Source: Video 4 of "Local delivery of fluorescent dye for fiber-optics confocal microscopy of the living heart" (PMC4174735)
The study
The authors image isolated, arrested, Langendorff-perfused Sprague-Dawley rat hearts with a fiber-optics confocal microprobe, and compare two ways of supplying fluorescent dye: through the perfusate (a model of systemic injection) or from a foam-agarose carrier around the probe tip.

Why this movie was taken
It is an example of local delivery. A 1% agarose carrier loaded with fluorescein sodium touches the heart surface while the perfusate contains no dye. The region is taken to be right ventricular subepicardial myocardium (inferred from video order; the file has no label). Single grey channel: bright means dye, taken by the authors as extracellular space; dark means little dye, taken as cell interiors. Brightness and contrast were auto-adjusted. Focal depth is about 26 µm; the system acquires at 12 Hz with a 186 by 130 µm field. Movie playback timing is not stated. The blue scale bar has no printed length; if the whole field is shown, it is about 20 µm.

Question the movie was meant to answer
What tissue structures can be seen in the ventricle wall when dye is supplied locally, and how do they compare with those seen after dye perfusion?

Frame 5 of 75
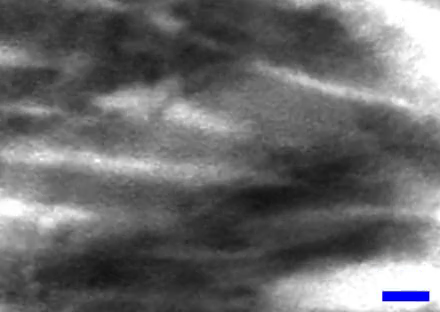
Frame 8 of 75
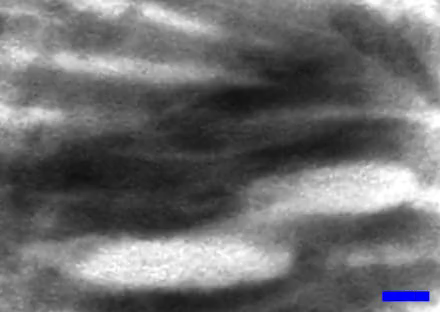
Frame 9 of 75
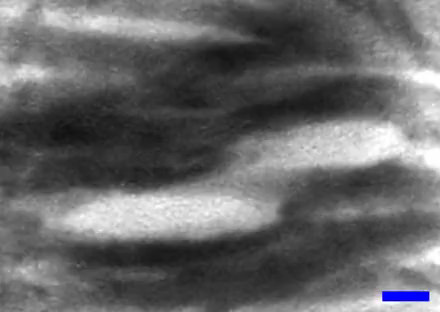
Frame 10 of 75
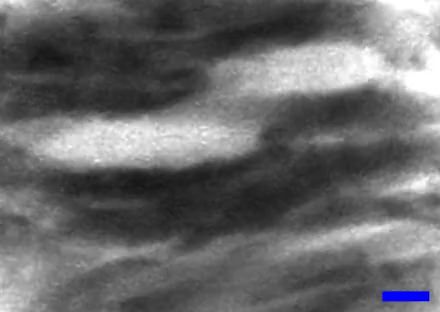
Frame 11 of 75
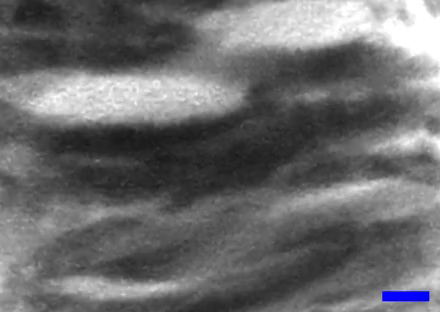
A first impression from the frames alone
Two smooth, evenly dye-filled, myocyte-sized bodies joined by a dimmer bridge. Seen: two bodies with smooth outlines, rounded ends and nearly even fill keep their shape while the tissue slides. The spindle is still intact in frame 15. Most interstitium elsewhere tapers and forks into thin clefts; these bodies have a definite outline and a myocyte-like size and direction. Neighbouring cells stay dark. Established: intact myocytes admit little fluorescein, while membrane-damaged cells can fill, and fluorescein can pass gap junctions. Inference: one possibility is a damaged myocyte with a coupled neighbour, the bridge being their junction. Another, not raised in the notes, is a blind-ended subepicardial initial lymphatic that has taken up dye from the interstitium and is pinched between two segments. The third is a pair of interstitial pools, which the second body's merging with bright tissue at one end supports. If lymphatic, local delivery would mark a drainage route that perfused dye might show less clearly.

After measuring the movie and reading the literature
Muscle-cell-sized bright body, identity unsettled
In one rat heart movie lit by dye from the probe tip, one smooth bright body the size of a muscle cell, joined by a dim bridge to a second bright body, is real tissue structure, but the movie cannot tell whether it is a pocket of dye between cells (slightly favoured), a leaky muscle cell or a lymph vessel.

What this movie cannot test comes first: there is no depth stack, membrane marker, lymphatic marker or large dextran, so the identity of the object is not settled. What follows concerns one site.

When dye seeps in from a carrier on the heart, spaces between muscle cells should light up and intact cells stay dark. In frames 8-15 one object stands out from the usual thin, tapering clefts: a smooth spindle, 90-103 by 18-22 um, evenly filled and surrounded by dark tissue. It is real. It keeps its shape in 8 of 8 frames where it is whole (about 6 distinct views), slides with its neighbours, and is almost unsaturated after frame 8. The same detector found no match in five other movies, only two of which used the carrier.

The second body and the bridge are real brightness features but less definite. The bridge is 54-65% as bright as the spindle, and the spindle's other end has a similar dim continuation. The second body has no closed outline at full brightness, but it lies in a rim of the field that is always bright, and a shallow dip that travels with the tissue suggests it may end there. I therefore no longer use its open end as evidence.

The leading explanation, about 45%, is an extracellular cleft cut obliquely, whose parts lie at different depths in a roughly 10 um slice. Similar grey levels, dim shoulders and equally even wide bands elsewhere in the movie fit. The closed outline counts against it, as do brightness and edge sharpness above those of the unsaturated wide bands in frames 72-74.

A leaky myocyte, about 33%, fits size, direction and outline, and such filling is known from heart slices and perfused hearts. No nucleus is seen, and a broad dim bridge is an odd junction between two equally filled cells. A lymphatic, about 8%, has a compatible calibre but no wall, valve or branching course. A blood vessel should be cleared by dye-free perfusate.

A fade test and an apparent brightening of the bridge settled nothing.

The authors do not single the object out. Figure 5D shows ordinary clefts, Figures 1 and 7 show only the setup and signal-to-noise, and the text reads all bright signal as extracellular. The finding is a real but single, unidentified structure with two ordinary explanations, and of low interest.

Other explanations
(a) Leaky-membrane myocyte filled with fluorescein: about 33% (coupled pair, about 10% of the total). For: size, direction, closed outline, dark neighbours, edges sharper than the unsaturated bands, possible right end of body 2. Permeable cardiomyocytes filling with excluded dyes is established (PMC10488113; PMC6033462). Against: no nuclear feature in the registered mean (weak at 2 um resolution); the bridge is broad and dim, unlike a thin junction between equally filled cells (inference). 
(b) Subepicardial initial lymphatic: about 8%. For: subepicardial plexus with calibres from 20 um is described across species. Against: no wall, valve or branching course seen; equally bright ends and offset are not specific. 
(c) Venule or other blood vessel: about 5%. The authors expect vascular dye to be removed quickly; large vessels in Video 7 are long tubes. 
(d) Display, clipping or fixed-pattern artefact for the spindle: under 3%. A fixed bright rim does affect body 2. 
(e) Other (non-myocyte cell, dye-binding matrix): about 6%.

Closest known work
Nearest opened: PMC10488113 (selected passages): dextran enters membrane-damaged cardiomyocytes in human and rabbit slices. Same: an excluded dye filling a myocyte. Differs: cut slices with co-stains; here there is no viability marker, so identity is not shown. 
PMC6033462 (opened, selected passages): single myocytes in Langendorff rabbit hearts take up YO-PRO1 after long ischaemia. Same preparation type; differs in dye and injury. 
PMC3926219 (opened, selected passages): review of cardiac lymphatic anatomy; no dye imaging of this kind. 
PMC4174735 (opened, source): same object, unremarked. 
PMC4725960 (keyword search only, no matches). 
Left as new: only that one such body is visible in an arrested rat heart under carrier-delivered fluorescein; its nature is not new if it is a pool or a leaky cell.

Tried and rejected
Open end of body 2 as proof of a pool: withdrawn after the rim and dip test. 
Fade test, frames 12-14: spindle 0.944, body 2 0.961, streaks 0.961-0.972, dark 0.961, level bins below saturation 0.944-0.955: does not separate cell from pool. 
Bridge brightening (98 to 106; 1509-px patch above 10%): other near-still pairs have patches up to 4032 px, and frame 11 is already about as bright there. Unlike those pairs it is one compact patch, so a small local shift is possible; not counted as dye flow. 
Nuclei: only a weak mottle, repeating at r 0.66-0.90, with edge gradients possibly contributing. 
Edge sharpness: not decisive, and against the pool when set beside frames 72-74. 
Global phase correlation was unreliable along the fibres; local matching used. 
Searches in checks found no report of this object; the search covers titles and abstracts only.

